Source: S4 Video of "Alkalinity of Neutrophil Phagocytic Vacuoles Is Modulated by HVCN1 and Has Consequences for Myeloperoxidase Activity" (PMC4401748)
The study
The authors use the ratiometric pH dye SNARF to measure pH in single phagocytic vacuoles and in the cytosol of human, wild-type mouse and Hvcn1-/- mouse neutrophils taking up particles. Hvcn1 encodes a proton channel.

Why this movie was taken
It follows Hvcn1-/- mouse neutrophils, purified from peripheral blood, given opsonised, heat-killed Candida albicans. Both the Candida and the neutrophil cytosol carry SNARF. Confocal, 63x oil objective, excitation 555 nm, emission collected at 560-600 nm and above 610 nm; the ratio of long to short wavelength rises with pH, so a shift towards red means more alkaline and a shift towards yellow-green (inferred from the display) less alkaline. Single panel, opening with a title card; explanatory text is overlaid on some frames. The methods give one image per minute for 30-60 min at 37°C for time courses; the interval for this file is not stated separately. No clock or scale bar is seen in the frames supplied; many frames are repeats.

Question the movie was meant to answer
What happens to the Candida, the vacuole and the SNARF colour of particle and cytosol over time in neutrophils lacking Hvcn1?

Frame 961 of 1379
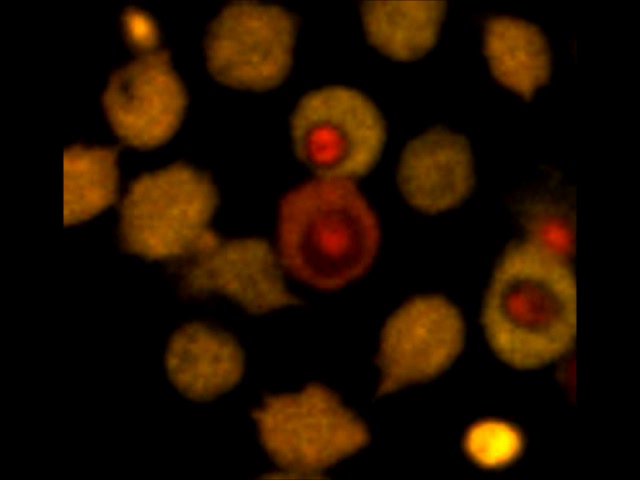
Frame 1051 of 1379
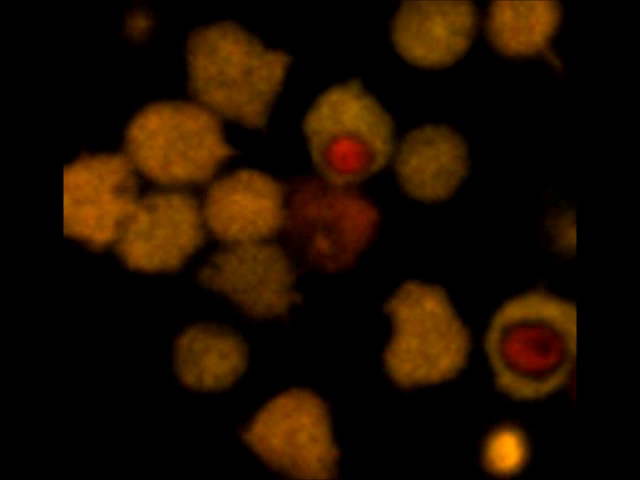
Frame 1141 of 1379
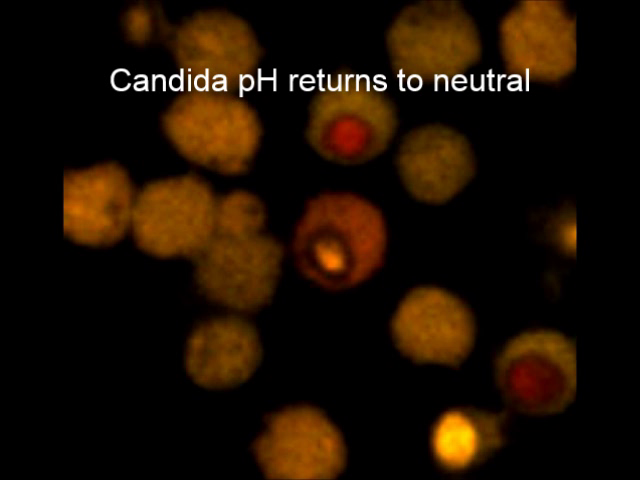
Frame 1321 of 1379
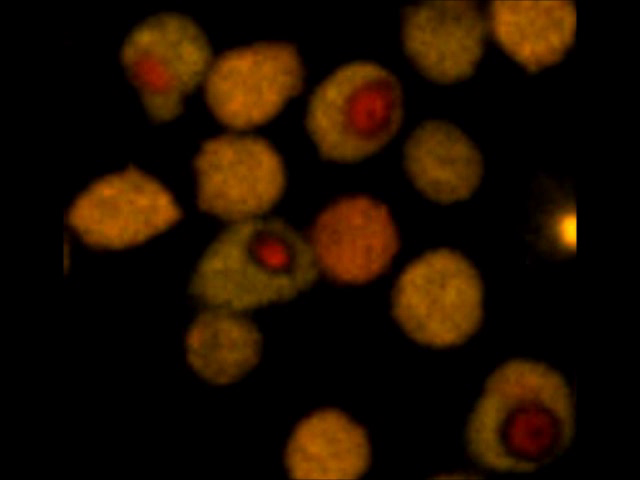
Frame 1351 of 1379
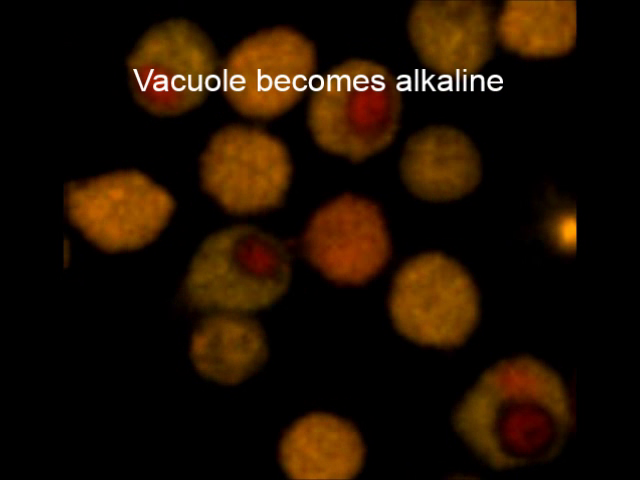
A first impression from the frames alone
Release may be a direct hand-over of the yeast between touching neutrophils, with a tether left behind. Seen: the neutral yeast moves to the edge facing the neighbour (1235), is out of view at 1273, and appears in the neighbour at the shared contact (1312). It is never seen free between them. A faint high-ratio strand joins the two cells at 1351. Established knowledge: non-lytic expulsion and cell-to-cell transfer of fungi are described for macrophages. Inference: this could be transfer rather than expulsion into medium followed by chance recapture. Because the yeast was heat-killed, any expulsion must be driven by the host cells, not by fungal growth.

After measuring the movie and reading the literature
Dead yeast passes between neutrophils, route unresolved
In the one event filmed, a neutrophil lets go of a swallowed dead yeast and a neighbour takes it up within two images; one image suggests the yeast's pocket was open to the outside first, which leans towards release and re-uptake, but the route was not seen.

The tests that would decide the route cannot be run here: no probe marks exposure to medium, no membrane is labelled, and the passage falls between images in one plane. What follows concerns 1 event in 1 movie.

A neutrophil lacking the Hvcn1 proton channel swallows a dead yeast, its vacuole turns strongly alkaline, and the yeast ends in a neighbouring neutrophil. The first reader suggested direct hand-over with a tether left behind. The passage is real; the route is unresolved.

The file has 44 real images, each repeated for 30 frames. Between 991 and 1081 the donor's swollen vacuole collapses and its yeast falls from a red/green ratio of 11.1 to about 2.3. It then stays in the donor, neutral, for six images. Donor and future recipient touch at 1081 and 1111, are separated along their joining line in 5 of 5 images from 1141 to 1261, and touch again at 1291. Between 1231 and 1291 the yeast changes cell with its size and ratio unchanged, and turns red at 1321.

Was the yeast exposed first? The donor's left rim falls from about 80 counts at 1171 to 8-16 at 1231. A control on 36 images of closed vacuoles in three cells weakens this: 9 show comparable small gaps, and only 1231 exceeds all of them, narrowly. Most false gaps come from late donor images whose alkaline cytosol gives little green; the other two cells give 0 of 11. The gaps at 1201 and 1291 are therefore not evidence. The rim also looks closed at 1081, 1111 and 1171, although the yeast is already neutral.

The strand appears in 1 image. It is faint, with green near the display floor, so its high ratio is not established. A retraction fibre after contact would explain it.

None of 3 other movies opened shows a clear hand-over. One S3 cell shows its yeast returning towards neutral, 8.3 to about 2.2, without transfer; S1 and S2 were only coarsely inspected.

I lean towards release and nearby re-uptake (about 0.6) over contact-guided passage (about 0.27). The source paper already reports vacuole collapse, rupture with release, and uptake by an adjacent neutrophil; its Figs 3, 4 and 5 and S4 and S7 Figs show no transfer. Tethered neutrophil-to-macrophage shuttling, and neutrophil-to-neutrophil drop-off and re-uptake, are published in zebrafish. Only an unproved contact-guided route between neutrophils remains new.

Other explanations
- Contact-guided hand-over without donor membrane, the recipient pulling the yeast from the pocket: about 0.27. For: passage within two image intervals, contact at 1291, strand at 1351. Against: gap in 5 of 5 images 1141-1261; the cell nearest at 1231 seems to be a third one.
- Sealed transfer with donor membrane (shuttling): about 0.08. For: strand. Against: rim near background at 1231; no donor-coloured cytosol rim seen at 1291. Untested for lack of a membrane label.
- A different yeast in the neighbour: about 0.05. Against: matching area and ratio, and simultaneous disappearance and appearance.
- Strand alone: retraction fibre, blur or chroma bleeding, or real tether. One image cannot separate these, and it does not discriminate between routes.

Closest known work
Nearest opened: PMC6746390. Zebrafish neutrophils hand conidia (also dead conidia and zymosan) to macrophages by tethered 'shuttling' with phagosome transfer; it separately reports neutrophil-to-neutrophil transfer by drop-off and re-uptake. Same: neutrophil donor, fungal cargo, dead cargo possible. Different: here 1 in vitro mouse Hvcn1-/- pair, a collapsed alkaline vacuole, and a donor that stays adjacent. Left as new: at most an unproved contact-guided route.
- PMC4401748 (source, opened in passages): already reports this event as release then uptake.
- PMC5564471 (opened in passages): cites this same video for dye recovery on release; no hand-over claim found there.
- PMC9302974 (opened in passages): macrophage Dragotcytosis as sequential exocytosis and phagocytosis, said to need live Cryptococcus.
- PMC1976318 (opened in passages): lateral transfer between macrophages, 4 events in 177 cells.
- PMC3430864 (search opening only): non-lytic expulsion of C. albicans from macrophages.

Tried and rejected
- My own earlier claim that the recipient's cup is open at 1291: withdrawn, since its gap (0.08) is matched by 9 of 36 closed-vacuole images.
- The first rim control (0 of 36): not relied on, because it could count the yeast's own green as rim. The stricter rule has the opposite bias, dropping rim where alkaline cytosol has R/G above 5; neither is clean.
- Colour of the 1261 blob: R/G 2.12 fits yeast (about 2.0) and neighbouring cytosol (about 1.9).
- Rim profile at 1291 in a check was centred on the wrong cell; redone in a check.
- Calling the strand high-ratio: green at the display floor.
- S4 as a crop of S3: best correlation about 0.5 at inconsistent scales, no positive control; independence unproven.
- S3 shared-yeast groups as transfers: no donor identified.
- Free-yeast ratios (1.4-1.8) as a neutral reference: pixels saturated, rough only.

